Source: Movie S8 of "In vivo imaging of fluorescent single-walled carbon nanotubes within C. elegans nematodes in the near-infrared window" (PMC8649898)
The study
The authors feed DNA-wrapped single-walled carbon nanotubes to C. elegans to use them as near-infrared fluorescent probes inside the living animal, and test whether the nanotubes are tolerated by the worms.

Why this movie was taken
It is the control of the longer-term toxicity test. Ten synchronized adult wild-type (N2) worms were placed on a nematode growth medium plate spread with 0.1 M NaCl, without nanotubes, kept at 20 °C and filmed after 4 days. A matching movie shows worms on plates with 5 mg/L nanotubes. This is a single-panel brightfield time-lapse with a 20x objective; there is no fluorescent marker, and grey levels show transmitted light only. The printed clock runs from 0 to 1977 s. Scale bar 100 µm. Many frames in the file are repeats (about 444 distinct of 1349).

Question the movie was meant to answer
What do the worms on the control plate look like and how do they move, if at all, after four days, as a reference for the nanotube-exposed plate?

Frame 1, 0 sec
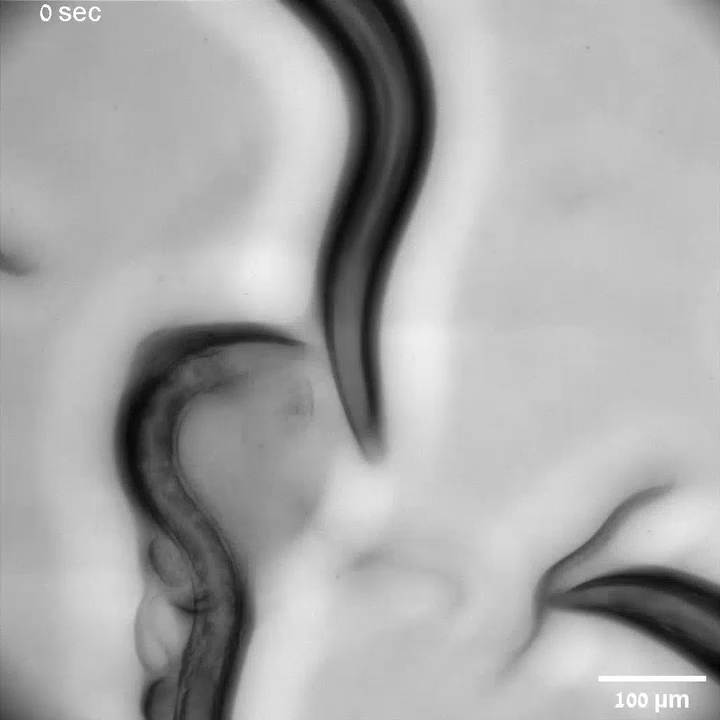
The system is a group of *C. elegans* on agar, each a tube of gut and gonad inside a pressurised, flexible cuticle lined by four strips of body-wall muscle. Motor neurons excite muscle on one side while inhibiting the other. This alternation sends bends along the body, and the surface film that presses the worm to the agar gives it the grip to crawl. Adult hermaphrodites also lay eggs that can hatch and repopulate the plate within days. This nanotube-free plate sets the baseline for posture, movement and apparent health after four days.

Parts of three large worms are in view. Their adult-like girth and smooth, tapered bodies argue against gross shrivelling. One holds a shallow S-bend, and its neighbour is hooked around a pocket of what is probably trapped liquid, so neither is a straight, slack rod. Granular internal tissue shows through the hooked worm, and the oval bodies along its flank, roughly 50 µm long, are probably laid embryos, which would mean reproduction has occurred. The thin, curved form beside the third adult's tip may be a young larva, though a crease in the film could look similar. Curved posture fits living, toned muscle, but a dead worm can also keep a bend, so only later frames can show whether these animals move.

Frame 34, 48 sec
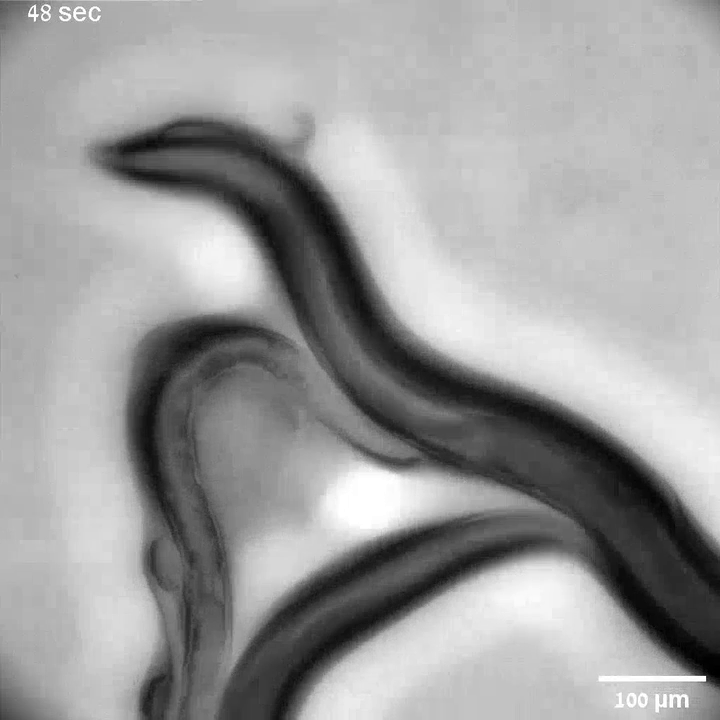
The worms are alive and crawling: dorsal and ventral muscles are contracting in alternation, sending bends along the body that push it through the surface film. The upper adult threads past the hooked worm at roughly 30–45 µm/s, its fine tail following the curved track of its front. That tail never leaves view: it slows by 39 s, then pushes back in by 48 s, so this adult has switched to reversing. The right-hand adult first backs out, then advances between its neighbours. That retreat may be a touch response to the larva at its tip, mediated by touch neurons and command interneurons, but its trigger is not shown.

The thin form is indeed a larva, because it bends and moves off, and a second crosses above the hooked worm. Both look like early larvae, so reproduction probably succeeded here. The hooked worm keeps its loop but swings its tapered tip, even before the neighbour presses on it, which suggests working muscle. A pale loop between the two dark ovals shifts about 50 µm along the flank, surrounds the upper oval, then flattens against the body. A larva bent double fits this best, though a moving film edge is possible. Both dark ovals keep their shape, as shelled embryos would.

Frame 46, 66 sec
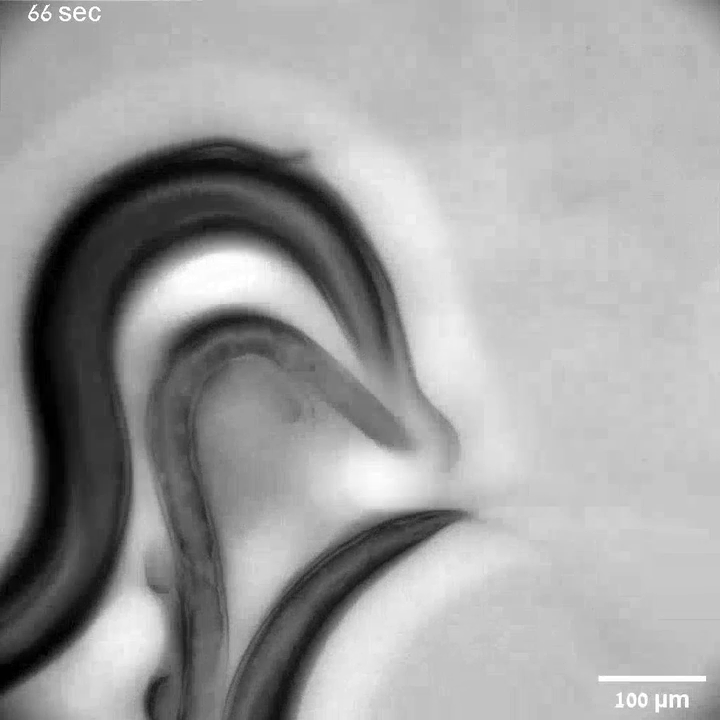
The large adult is crawling vigorously around the hooked worm, steering one deep bend and passing it back along its whole body. Its leading end curls round and exits past the hooked worm's far flank while its tapered rear is drawn in behind, both at roughly 35–50 µm/s. The arch stays almost in place as successive body segments slide through it, so the muscle wave travels backward about as fast as the worm advances, with little slip. In *C. elegans*, motor neurons driven partly by stretch from the segment ahead relay such bends. The tight path may reflect touch or capillary pull from a shared liquid film.

The larva flicks its free end beside the passing adult. The lower adult's fine tip pulls back; since this end trailed when the animal first crawled in, the worm has probably ended its reversal and resumed forward crawling. The hooked worm's end reappears, but its loop barely changes, making it the least active animal just now. The upper oval on its flank loses contrast at its outer edge as the adult's bright halo sweeps over it, but not its outline, so a laid embryo still fits.

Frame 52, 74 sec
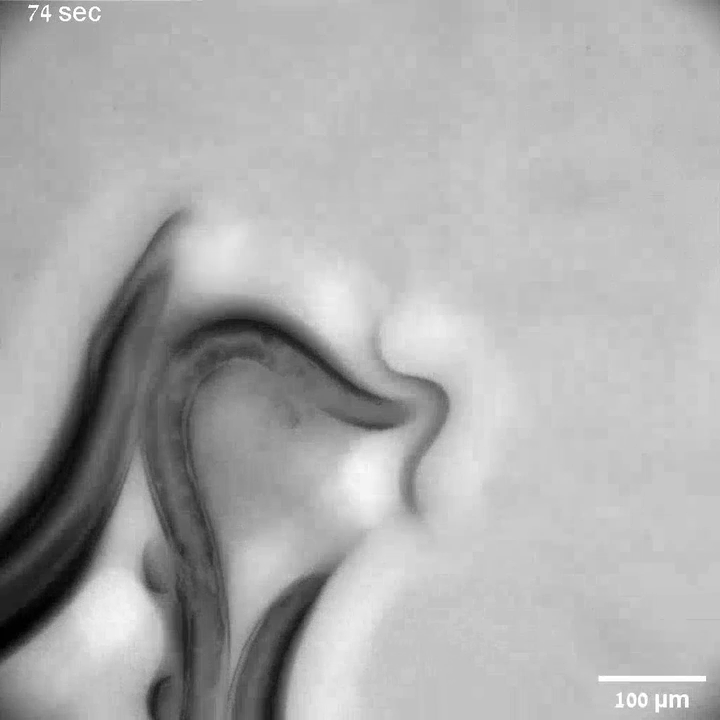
The large adult keeps crawling away, drawing its rear end back around the bend its front has already followed. Its tapered end slides over the hooked worm at about 40 µm/s, so propulsion continues in the body beyond view. A larva along its outer flank shifts the same way; the film of liquid between them probably drags the small animal along, though it may also be crawling.

The adult's departure uncovers a second larva, which goes from gently curved to a tight S against the hooked worm's tip. Two opposite bends in a body about 200 µm long, near L1 size, show its muscles working, and the two larvae together strengthen the case for successful reproduction.

The hooked worm bends its free end upward while its loop stays put. This probably reflects local muscle contraction, but release from the adult or a larval tug could add to it. The lower adult's tip withdraws faster, at about 10 then 25 µm/s. This is the fine end that trailed during its first run, so it is most likely the tail following a forward run.

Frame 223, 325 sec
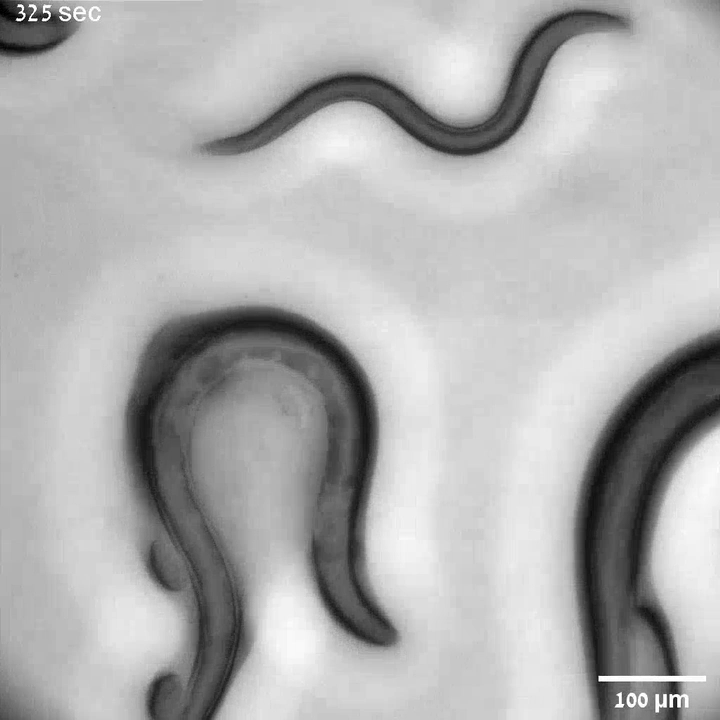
The hooked worm is locomoting after all: it feeds its body forward and backward through its own bend while searching with its free front. It stays nearly still until about 163 s, then advances at about 3 µm/s; the length beyond the loop grows from roughly 390 to 600 µm by 233 s. It slips back, advances again, and from 286 to 304 s reverses at about 10 µm/s, leaving its front curled against the pocket by 312 s. By 325 s it is advancing again with its tip hooked downward. The blunt tip is probably the head, whose muscles are controlled more independently than those behind. Pauses broken by short runs and reversals resemble dwelling, although film drag could also hold it, so my "least active" label missed these bouts.

The ovals beside it hold position and shape while the body slides past, again fitting laid embryos.

A worm about 500 µm long crawls out from beneath larger animals and holds a clean wave, near L3 size. Since hatchlings without food arrest as L1 in other work, its size implies feeding and growth, probably among progeny. Adults keep passing through.

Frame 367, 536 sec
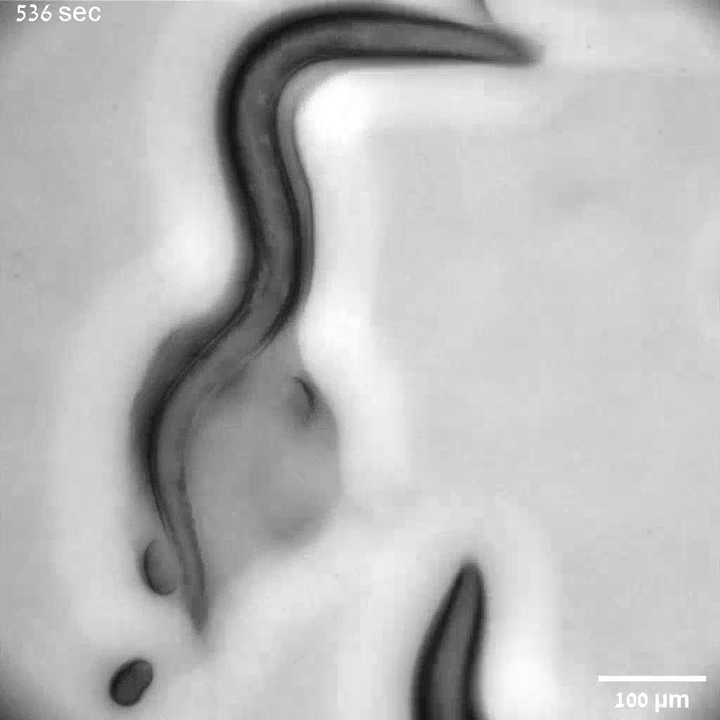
The hooked worm breaks out of its loop by backing up, then crawling off on a new heading. It stretches its front outward until about 350 s, then reverses at up to 12 µm/s, and by 396 s its tip points away; it then advances at no less than about 6 µm/s by 431 s. Reverse-then-reorient is a standard *C. elegans* steering move. Another adult touches its rear only near 387 s, so that contact did not start the reversal, although posterior touch could favour the forward run that follows. This adult probably backs in, fine end first; from 396 s its blunter end swings through a tight hairpin and leads it away by 422 s, an omega-like turn.

The first worm nearly pauses until about 501 s before its front bends sharply aside and its tail advances again, so bouts of movement alternate with rest. Its whole body, roughly 850 µm long, now shows a fine tail and blunter leading end, supporting the head assignment. The pocket keeps its rounded outline without the loop, suggesting a viscous deposit or agar dent rather than free liquid.

The lower oval, now clear of the body, keeps its shape at about 50 × 35 µm, strengthening the laid-embryo reading. An L1-sized larva appears by 448 s and is gone by 501 s.

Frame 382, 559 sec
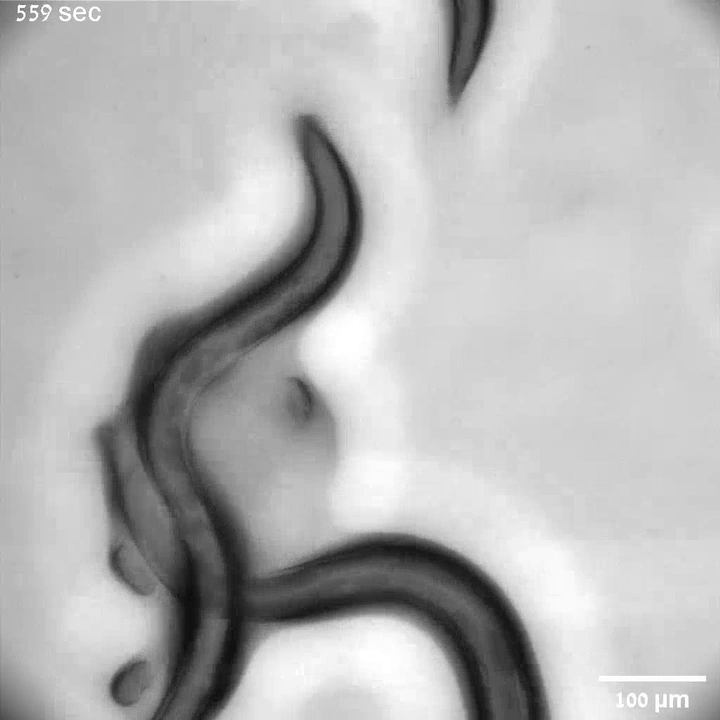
The formerly hooked worm reverses: it abandons its new heading and draws itself tail-first along its own track at about 12 µm/s. Its fine tail has slid past both ovals by 545 s, and its blunt front, which had pointed sideways, swings round and follows. The bend beside the pocket stays in place as the body slides through, so bends are now travelling from tail to head. In *C. elegans*, backward command interneurons and A-type motor neurons drive this.

A second adult steers in at about 20 µm/s and touches the flank only after the reversal has begun, so that contact did not start it. Another animal near the head could have, but no touch is clear. The second adult slows on approach, then its leading end probably passes beneath and along the far flank by 559 s. It pushes the upper oval outward without obvious collapse, as expected for a loose, shelled embryo. A third, pointed end backs in, then retreats slightly.

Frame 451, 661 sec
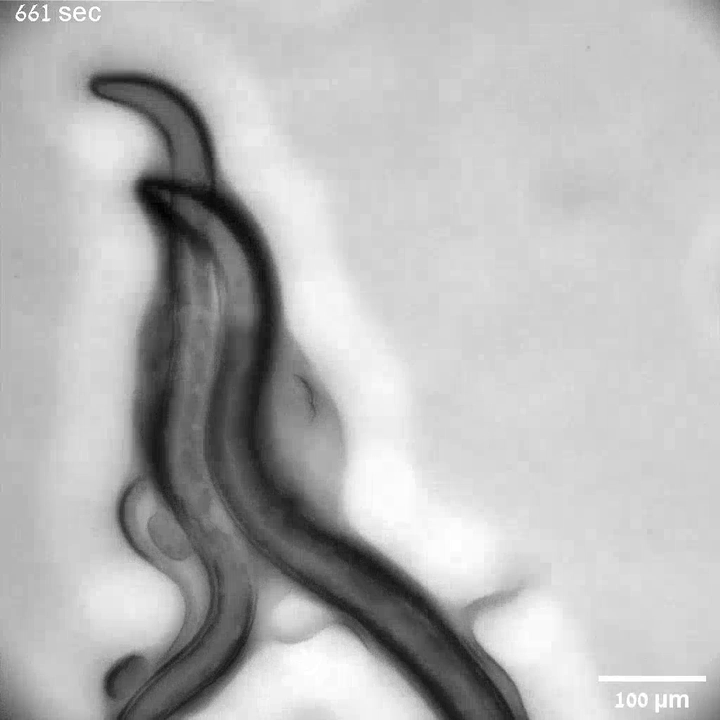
The two adults repeatedly trade reversals for new forward runs, and finish crawling side by side. The first worm ends its backing run by 577 s, creeping forward and wrapping its head around the pocket, while the second pulls its leading end out from beneath it. By 595 s their front ends meet. By 612 s the first worm has withdrawn most of its arch as the second pushes in, then by 625 s it extends straight out on a new heading. Head-contact avoidance, which in *C. elegans* uses nose touch neurons feeding backward command interneurons, is a plausible trigger, but one encounter cannot prove it.

From 625 s the first worm advances at about 5 µm/s and the second follows its flank at about 4, then 8 µm/s, crossing its neck by 661 s. Shared-film capillarity probably holds them together. Thin larvae gather near both, one apparently curled around the upper oval, which shifts without losing its shape, again fitting a shelled embryo.

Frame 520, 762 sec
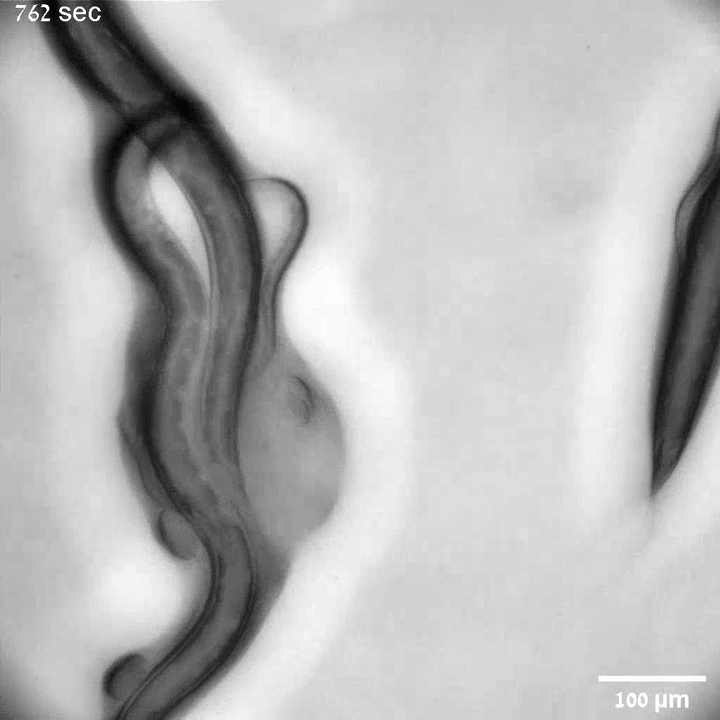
The animals pull apart at different speeds, which makes crawling pace here depend partly on contact. The second adult keeps going forward out of the group, its finely tapered tail trailing past the pocket at about 4 µm/s on average, with a near-halt around 690 s. The first stays behind: its front reaches outward at 678 s, draws back by 696 s, probes again, then curls across its departing neighbour by 762 s, more like local head searching than travel.

A larva about 220 µm long, L1-sized, detaches from the second adult's flank and crawls freely at about 6 µm/s with a clean wave, so its motor circuit works unaided. A third adult then sweeps in at roughly 25 µm/s and touches it at about 718 s; a thin form on that adult's flank from 722 s is probably this larva, captured by shared-film capillarity. The adult slows to about 6 µm/s as its tail leaves.

Another larva emerges beside the pocket and bends into a hairpin. The larva-like curl leaves the upper oval, which keeps its outline, still consistent with an embryo.

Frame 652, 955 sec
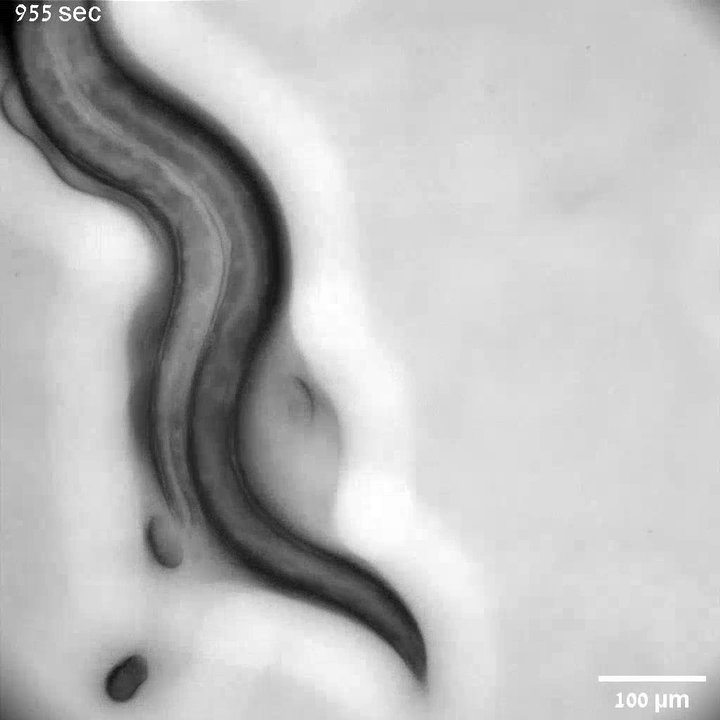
The two adults stay in contact but run separate motor programmes. The first turns its probing into travel: its head slips back over its neighbour by 828 s, bends sharply outward at 859 s, and leads a forward run. By 925 s its front again lies along the other worm, perhaps zipped there by the shared film, and its fine tail follows at about 2, then 5 µm/s.

The other worm, probably the second adult backing up rather than leaving for good, sends a tapered end past the pocket by 801 s. That end edges in and out with little net progress until 889 s, withdraws by 925 s, then pushes out again at roughly 10 µm/s with a hooked tip. It is fine-pointed and emerges where this worm's tail had trailed away, so it is probably the tail: pushing out is then a reversal, and withdrawing a forward move.

A larva-like form clings to the first worm's outer flank. Both ovals keep their shape and stay behind as the bodies slide away, further supporting laid embryos.

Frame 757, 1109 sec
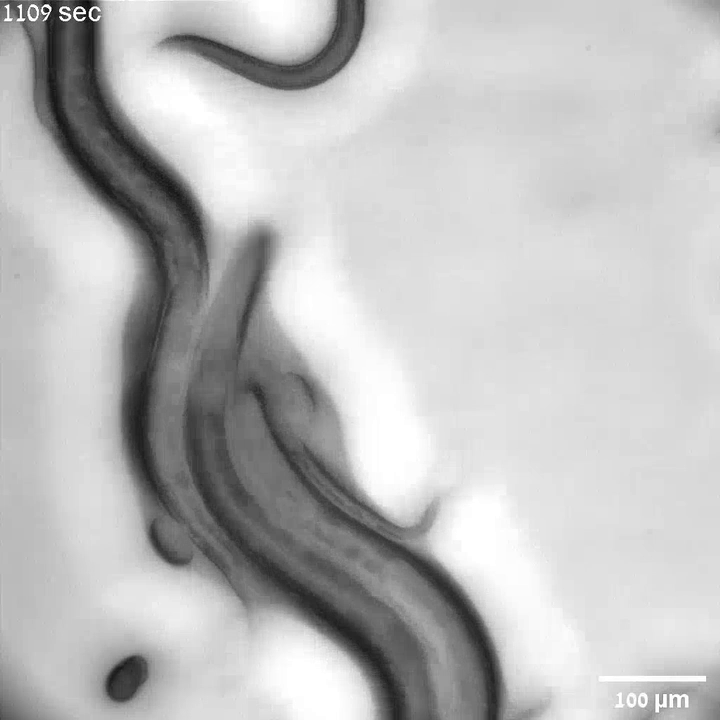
The second adult runs a reverse-and-reorient sequence, then backs up again until it partly separates from the first. It drives its fine, probable tail past the frame edge by 964 s. By 969 s its opposite end has been drawn into view; at 973–977 s that end, probably its head, swings across the first worm onto a new heading and runs out of view. The tail follows it back to the pocket at up to about 20 µm/s by 995 s. It pushes out again by 1030 s, stalls until 1057 s, then slides out at roughly 10 µm/s, and by 1109 s the blunt probable head has peeled off the first worm. The first worm's tail partly follows these excursions, suggesting drag through their shared film. Another adult-sized body apparently comes in the opposite way along the second's flank, its tip advancing at about 5 µm/s.

A larva about 270 µm long crawls in with a clean wave at about 9 µm/s, meets the group and lies zipped along a flank with only its tip free, probably held by capillarity. A slender juvenile makes a teardrop loop, then coils so tightly by 1087 s that it crosses itself, and opens into a hook by 1096 s, resembling an omega turn. Both ovals remain intact and unhatched, if they are embryos.

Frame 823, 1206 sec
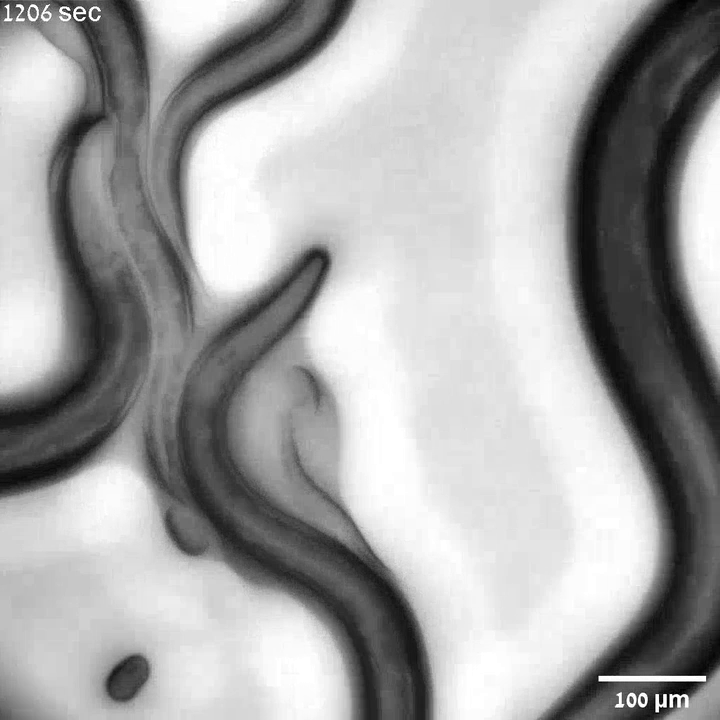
Crawling adults use the group's shared film as a lane, probably guided by capillarity and flank contact. The blunt end that had peeled off swings back against the first worm and pushes forward at about 4, then 10 µm/s. A second adult follows at 5–7 µm/s, then bends away by 1175 s; by 1206 s a fine tail trails down its route, while another blunt end pokes out below.

Another adult approaches at about 20 µm/s, meets the group by 1158 s, turns its front and presses in among the bodies until 1184 s. By 1189 s it has redirected along the flank, advancing at only about 6 µm/s to 1206 s. Probable nose contact could prompt this turn, but the film could also steer it. Away from the group, a large adult covers over 400 µm between 1189 and 1206 s, at least 25 µm/s, consistent with contact slowing the others, though arousal may also differ.

A roughly 200 µm larva pulls free and undulates away at about 8 µm/s, overcoming its probable capillary hold. The hooked juvenile leaves with its fine tip trailing, as expected after an omega turn whose tail follows last. Both putative embryos remain unhatched.

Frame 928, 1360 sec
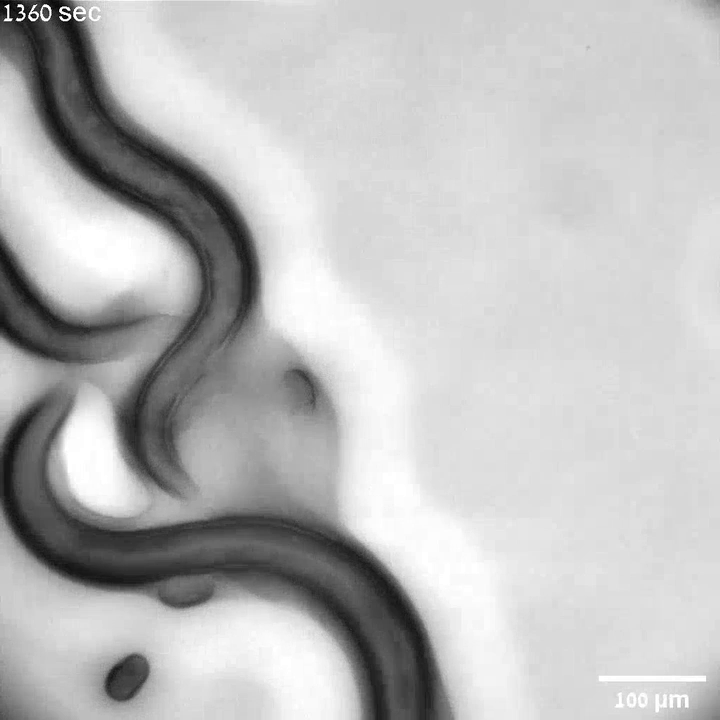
The lower adult is searching for a route, alternating fast, brief reversals with forward runs until it commits to a new heading. Its blunt, probable head swings against its neighbour by 1215 s, retracts at about 13 µm/s to the upper oval by 1233 s, and pushes up along the neighbour by 1281 s and beyond the pocket by 1294 s. It then snaps back at roughly 30 µm/s by 1303 s and heads outward past the lower oval. At about 1350 s it backs up some 150 µm within 5 s, advances again, and by 1360 s has curled back toward the group. Repeated contact or shared-film pull could prompt these switches, though spontaneous reversals are also normal.

The group loosens as other adults leave and the remaining one bends into a wave, its fine, probable tail staying near the pocket while about 90 µm more body enters view. That fits backing up. Another tapered end arrives alongside.

The sweeping adult shifts the upper oval about 55 µm and turns it without obvious collapse, again fitting an embryo. The lower oval stays put. The pocket's curved mark never moves, so it is probably a film feature; a thin line below it shifts and is gone by 1352 s, so that could be a larva or a film edge.

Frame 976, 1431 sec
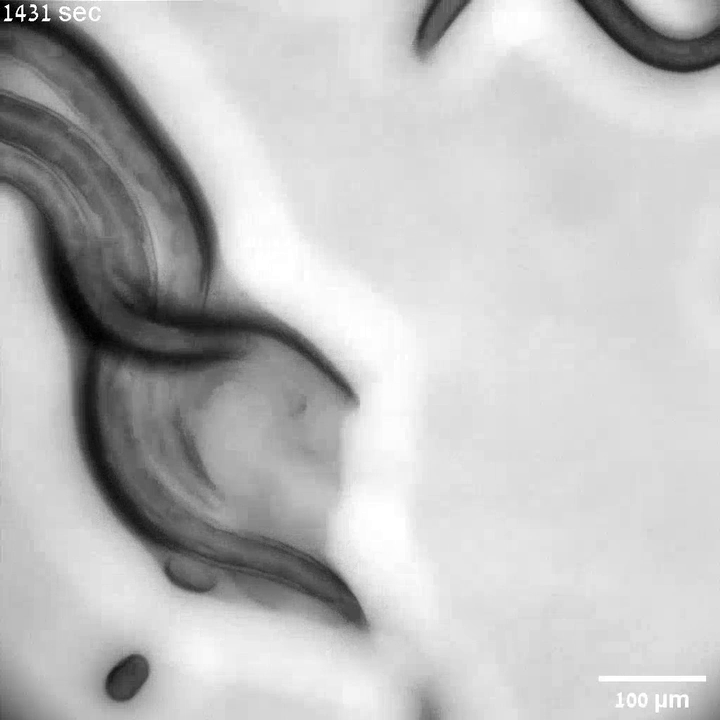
The lower adult rejoins the group by crawling forward, fast at first and then slowly once pressed against other bodies. Its blunt head crosses the arriving worm and runs up along the neighbour's flank at roughly 20–30 µm/s until about 1387 s. Its tapered tail comes into view by 1400 s, slips back briefly, then from 1409 s advances at about 6, then 3 µm/s, which supports the earlier head assignment. N2 worms usually forage alone on food in other work, partly through a laboratory-derived NPR-1 receptor variant [PMC6224195], so capillary trapping probably explains the clustering better than social attraction, though food depletion could contribute.

The arriving worm swings its tip from downward to across the pocket by 1395 s, then creeps along the film margin at about 3 µm/s, apparently guided by it. Farther off, another adult bends freely alone.

The upper oval shifts slightly, still intact. The pocket's curved mark fades to a speck, which redistributed film would explain.

